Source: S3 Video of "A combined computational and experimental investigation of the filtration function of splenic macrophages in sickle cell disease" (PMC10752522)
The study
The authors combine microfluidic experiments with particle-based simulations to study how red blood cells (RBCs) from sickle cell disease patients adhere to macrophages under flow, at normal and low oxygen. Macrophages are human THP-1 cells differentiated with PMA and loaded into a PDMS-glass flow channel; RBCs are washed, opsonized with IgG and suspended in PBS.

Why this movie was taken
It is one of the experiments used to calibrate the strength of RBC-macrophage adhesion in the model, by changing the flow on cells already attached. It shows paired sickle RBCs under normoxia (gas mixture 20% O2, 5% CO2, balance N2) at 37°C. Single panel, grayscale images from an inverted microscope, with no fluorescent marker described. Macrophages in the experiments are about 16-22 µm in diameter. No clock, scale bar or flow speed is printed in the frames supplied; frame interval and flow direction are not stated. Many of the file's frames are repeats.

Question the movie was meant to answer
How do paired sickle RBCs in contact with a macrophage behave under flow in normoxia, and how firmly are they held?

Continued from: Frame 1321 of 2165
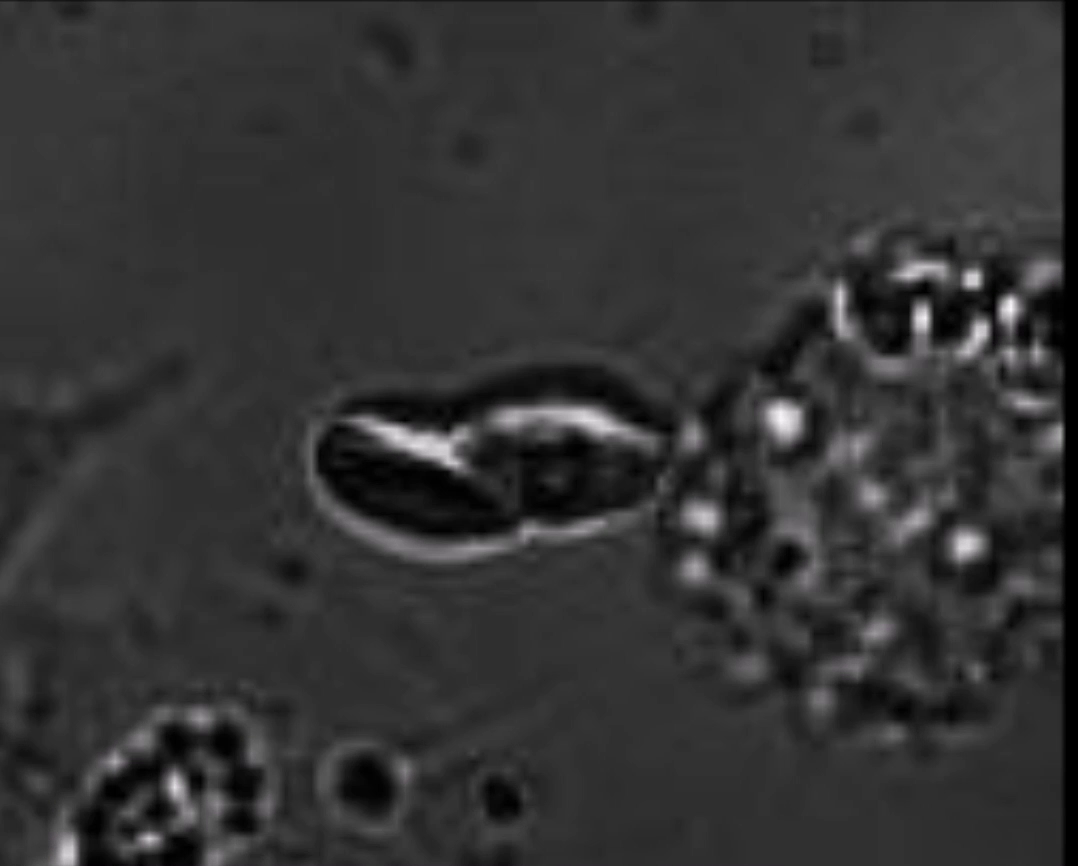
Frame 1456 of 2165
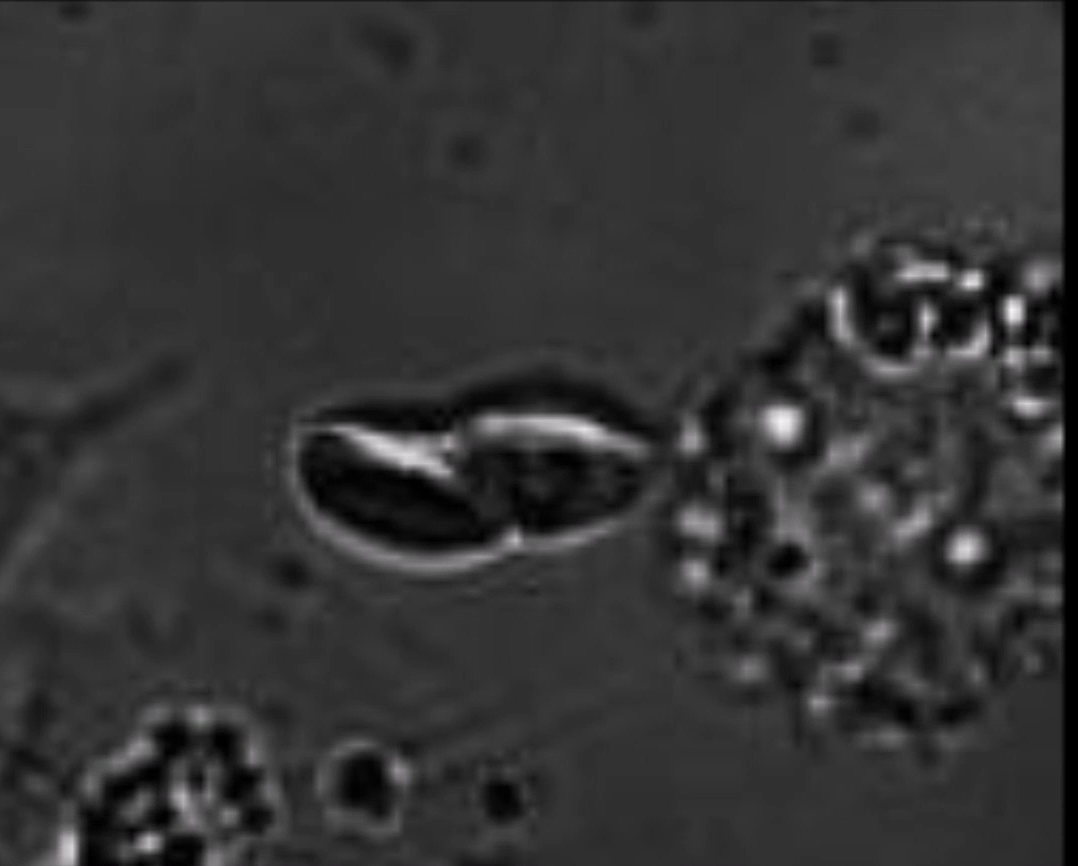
The contact gives a little and then catches. Early in the interval the sickle pair jerks away from the macrophage by roughly 0.7 µm, taking a typical macrophage size, draws back by about a third and then holds its new position. Neighbouring cells and the macrophage's vacuole stay put, so this is real displacement of the pair, and the partial recoil shows that an elastic link to the macrophage survives.

Most of the change in shape is at the attachment. The inner cell's macrophage-facing end was narrow but blunt; now its lower corner draws in and the end tapers toward one spot on the margin. Some IgG-FcγR bonds there probably peeled open, leaving fewer to carry the load through a thin neck or tether barely resolved here. Membrane stretch alone could also do this. Streaks in the fluid become fewer and no stronger around the step, so nothing shown here points to a further rise in flow; chance failure of a few bonds under a steady pull fits at least as well.

The outer cell and the junction move together by about the same amount, and the junction stays closed. The absence of later creep suggests a new balance with drag.

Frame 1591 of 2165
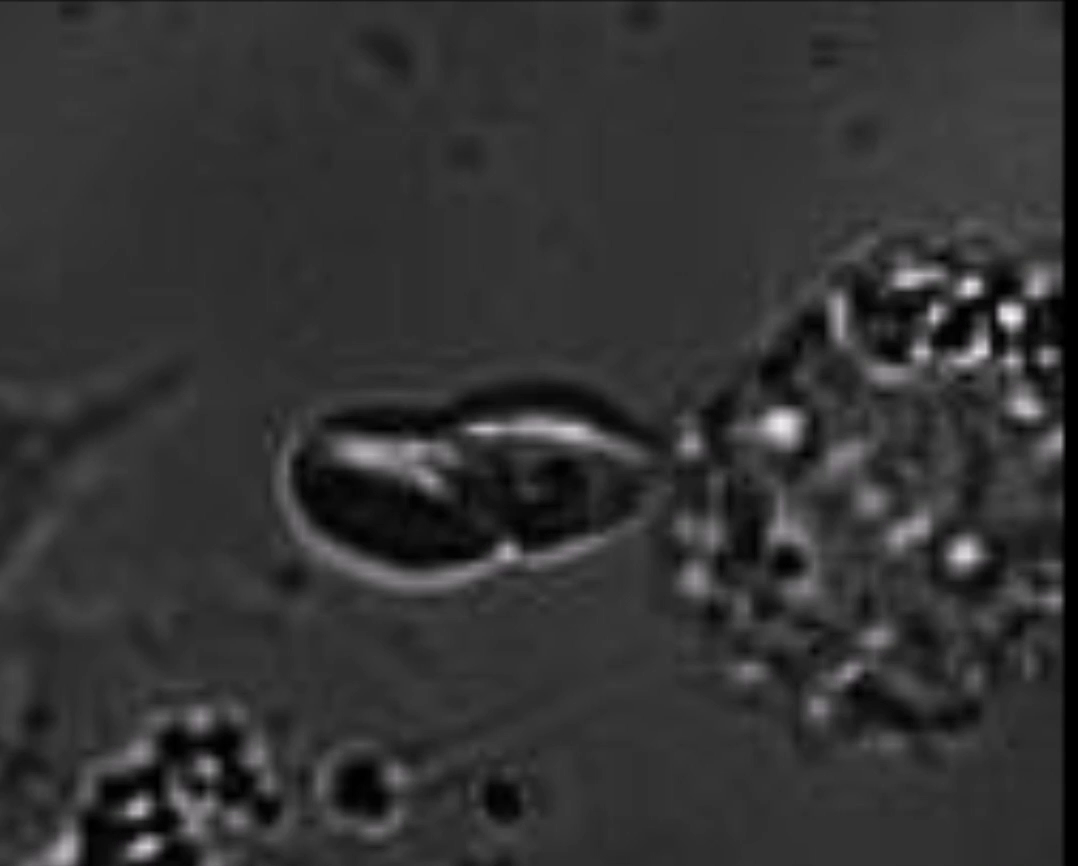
The attachment keeps its grip while the outer sickle cell turns or reshapes. No second slip follows the earlier one: the inner cell stays tapered to the same spot on the macrophage's margin and the junction stays closed. The outer cell becomes broader and blunter at its free end little by little across the interval, as its slanting ridge spreads and lies more nearly along the pair's axis. The junction notch moves slightly sideways, a little more than the field drifts.

The outer cell does not recoil toward the macrophage, and the few streaks that still cross the fluid are as long as the field, so this is probably not simple relaxation after the flow eases. A pair held by a narrow patch of IgG-FcγR bonds could twist slowly about its long axis, showing more of the outer disc's face, which would fit the small-anchor idea. Unfolding of the flexible membrane is another possibility. Late focus changes alter granules in both granular cells, but the broadening begins earlier. The macrophage still forms no visible cup.

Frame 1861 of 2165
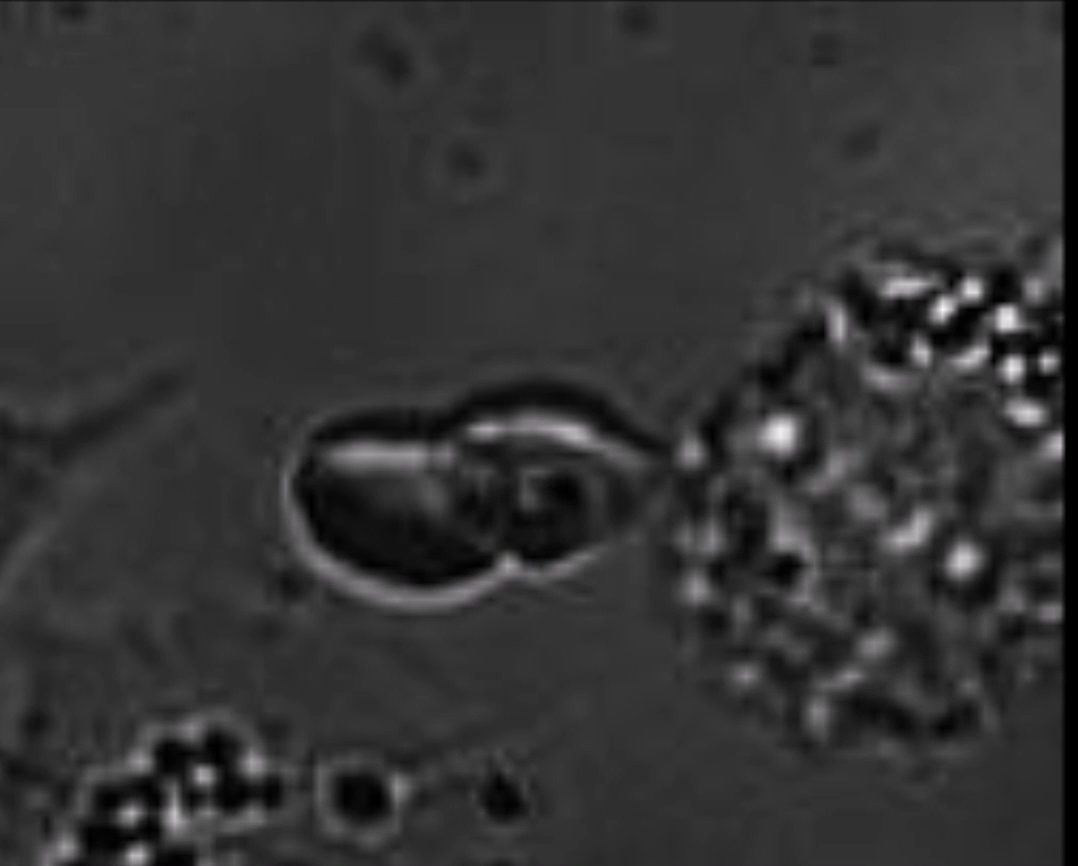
The attachment still holds while the pair finishes the slow turn begun earlier. Both sickle cells broaden across their long axis, the outer one most, mainly in the first third of the interval; after that they nearly stop. The outer cell's ridge loses its slanting branch and settles along one edge, while the inner cell's central dark spot becomes clearer, as expected if more of each dimpled face comes into view.

The pair neither shortens nor draws back toward the macrophage. Elastic recoil after a fall in flow should shorten it, so twisting about the tapered anchor is the better explanation, although partial unfolding of the membrane could add to it. A small cluster of IgG-FcγR bonds would resist pulling yet allow such turning.

The inner cell's end remains drawn to the same spot on the macrophage's margin, with no second slip, and the junction stays closed. The macrophage forms no visible cup, so its grip still looks like adhesion without engulfment.

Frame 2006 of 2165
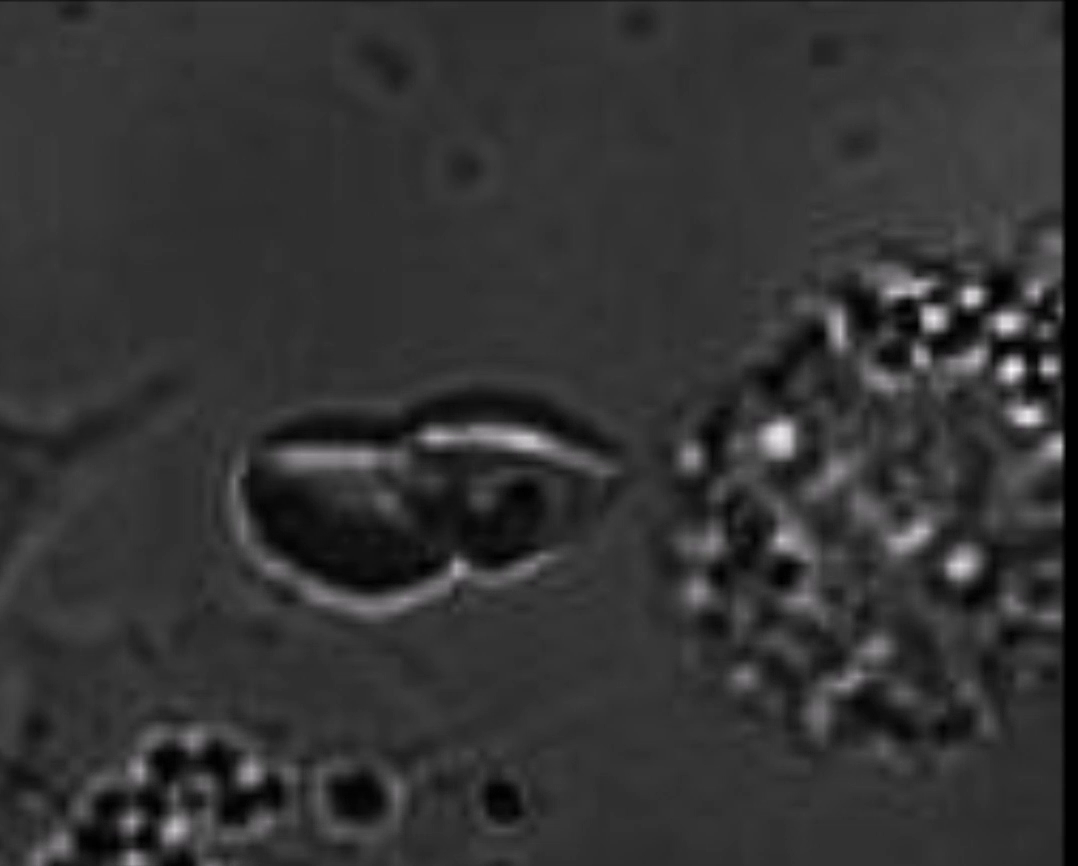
The pair's attachment gives way a second time, yet something still appears to restrain it. After a steady hold for about two-thirds of the interval, both sickle cells jump roughly 1 µm away from the macrophage between one captured image and the next, then slow to a faint creep, leaving a clear gap between the inner cell's tip and the macrophage's margin. The macrophage barely moves, so this is real displacement. The red cells move together, passing the pull along without opening the junction.

The inner cell keeps its sharp taper across the gap. A freed elastic cell should round up and be carried off by flow, so the taper and near halt suggest a stretched membrane tether, too thin to resolve here. In other work, red cells stuck to glass under shear grow such tethers, which lengthen steadily above about 0.15 Pa [PMC8228733]. A few IgG-FcγR bonds probably still anchor its far end while broader contact has peeled or the neck has lengthened. Complete release with slowed flow, or sticking to the glass, remains possible. No streak marks a flow rise at the slip, and the steady period beforehand fits gradual bond loss.

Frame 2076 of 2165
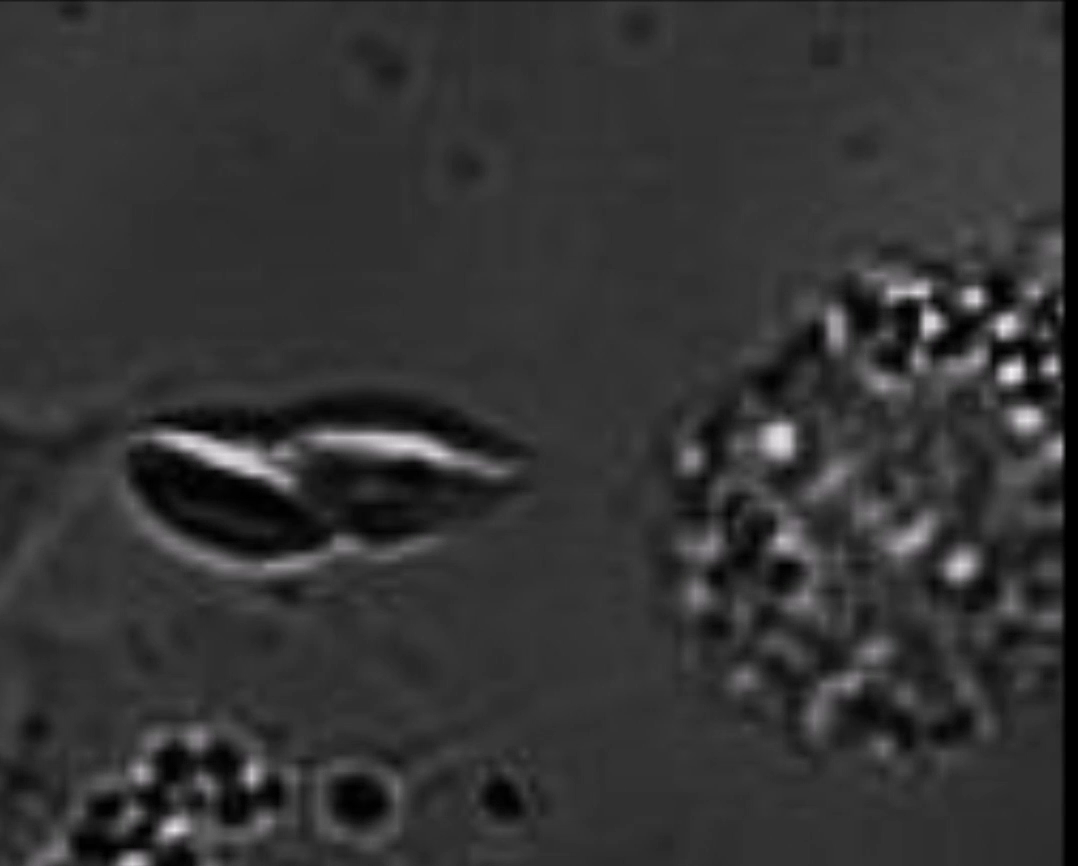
The pair is now being drawn steadily away from the macrophage, so the balance after the last slip did not last. Both sickle cells creep from the start at a slow, fairly even rate, then speed up several-fold late in the interval, while the macrophage stays put. The gap grows to over a quarter of the macrophage's diameter, roughly 5 µm if it is of typical size.

The inner cell keeps its sharp point facing the macrophage. A freed cell would probably lose that taper and be swept off quickly, and this creep is far slower than the cells that streaked past earlier. A thin membrane tube paying out from a few remaining IgG-FcγR bonds is therefore the better guess. At most a barely detectable line runs on from the tip, too faint to call a tether, and slow sliding or rolling on the glass remains possible.

As the motion quickens, both cells narrow and the pair lengthens slightly; the outer cell's slanting ridge returns and the inner cell's dark spot fades. This reverses the earlier broadening and probably reflects turning edge-on plus some stretch, perhaps under stronger flow. The red cell junction still holds, outlasting the broad macrophage contact.

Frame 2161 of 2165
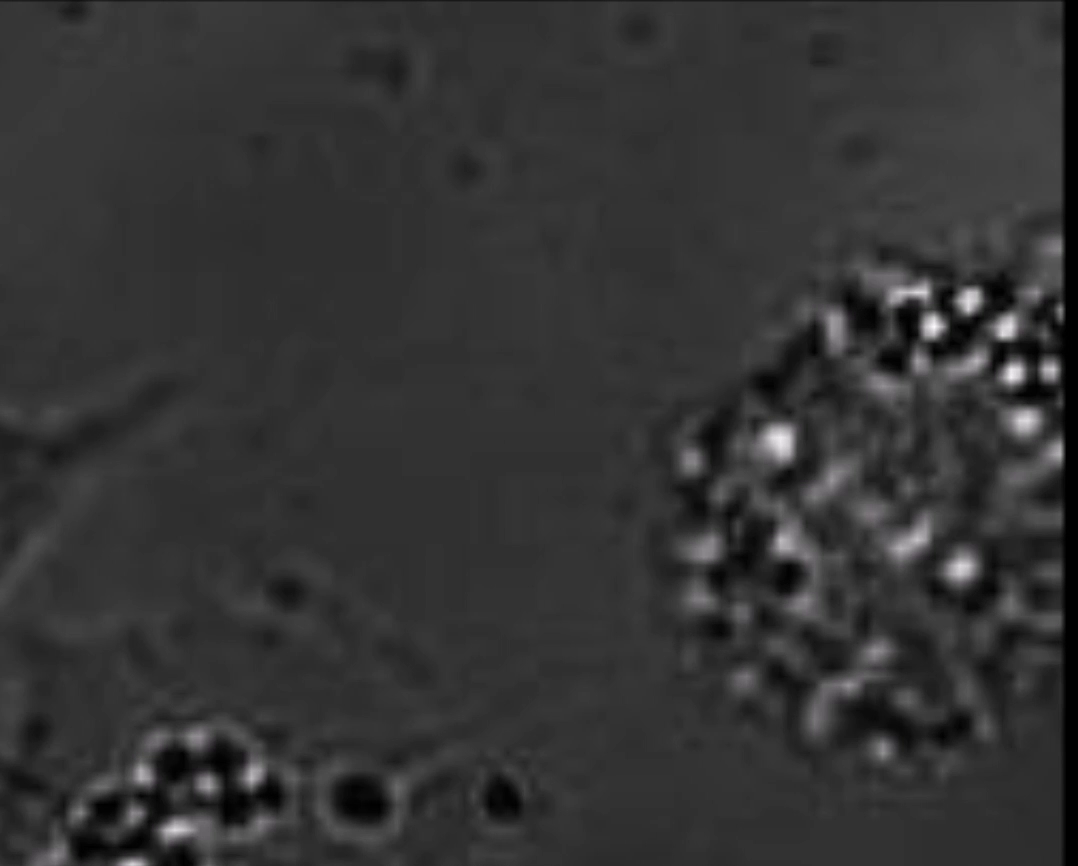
The sickle pair has now lost its hold and is carried out of view, so drag has finally beaten the attachment. Both cells move away from the macrophage ever faster, narrowing to a thin, strongly refracting, edge-on shape, until the gap behind them exceeds half the macrophage's diameter. In the last image that holds them they are only half as distinct, yet their edges are still sharp and the glass-attached process beneath shows through, and in the next they are gone. The pair therefore probably shot away during that one exposure, although lifting out of the focal plane could add to the fading.

The final jump is many times larger than any step before it, which suggests that a restraint broke at that moment: the last IgG-FcγR bonds or a membrane tether. No tether was clearly resolved across the gap, however, and the rupture itself is not visible. The narrowing probably combines more turning edge-on with some stretch. The two red cells still appear joined when last seen, so the macrophage contact was the weaker link under this loading. The macrophage keeps its margin and granules unchanged and shows no captured cell or obvious fragment: it adhered to the pair, firmly but reversibly, without engulfing it.

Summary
A THP-1 macrophage holds a sickle red cell that carries a second one downstream, so its contact bears the drag on both. IgG-Fcγ receptor bonds probably supply that grip. Times are frame numbers because the real interval is unknown. From 1 to 791, flow is slow, the rounded pair stays attached, and by 791 a narrow gap shows along much of the inner cell's facing edge. Near 877, cells begin to streak past and the pair abruptly narrows by about a quarter, turning edge-on; it is pulled out by roughly 1.5 µm, springs most of the way back, and holds that shape to 1321 while streaks continue. Near 1365 the pair slips by under 1 µm, partly recoils and catches again, now tapering to a smaller attachment. It broadens slowly by 1861, probably by twisting about that anchor. A second slip near 1957 opens a gap at the macrophage. The pair then creeps away, accelerates from about 2060 and vanishes abruptly just after 2121. The cells still look joined when last seen, and the macrophage shows no cup or captured cell.

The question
The movie answers this partly. Under normoxia, the pair behaves as one deformable, linked unit: it aligns with the pull, turns, tapers at the macrophage and leaves together. Frames 1 and 791 show the hold, 1051 and 1861 the narrowed and then broadened pair, and 2161 the empty site. The macrophage holds it firmly enough to survive a visible rise in flow and a first slip, with elastic recoil both times, but reversibly. A single normal red cell in the study's companion movie also turns edge-on on its macrophage in faster flow, so that response is not special to sickle cells or pairs. Bond strength cannot be given, because flow speed, time and scale are missing. Passing cells reveal the first rise in flow, but nothing marks one at either slip. The rupture itself is not visible. A single pair also cannot show how typical this is, or how hypoxia would change it.

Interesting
First, the red cell junction outlasts the macrophage contact. IgG bridging or sickle cell stickiness could join them. The persistence is clear, but greater bond strength is not, since the junction carries only the outer cell's drag. Pulling pairs apart with micropipettes at varied IgG doses, and with unopsonized controls, would test this.

Second, the attachment fails in slips separated by holds, with a tapered tip persisting across the gap and a sudden final departure. Stepwise loss of bond clusters, or a membrane tether, could explain this; red cells stuck to glass do grow tethers under shear [PMC8228733]. I am fairly sure of the steps but unsure of the tether. Membrane dye, fast imaging and constant measured flow would separate tether growth from bond loss and from flow changes.

Third, the macrophage adheres without visibly starting engulfment. Too little time could explain it: in a related chip, THP-1 macrophages took 20.9 ± 12.1 minutes to internalize oxygenated sickle cells [PMC9963977]. Sparse IgG, CD47-SIRPα inhibition or a small contact are alternatives. I am confident no cup is visible in this plane, but not of the cause. Actin imaging with IgG titration and CD47 blockade, with and without flow, would test it.

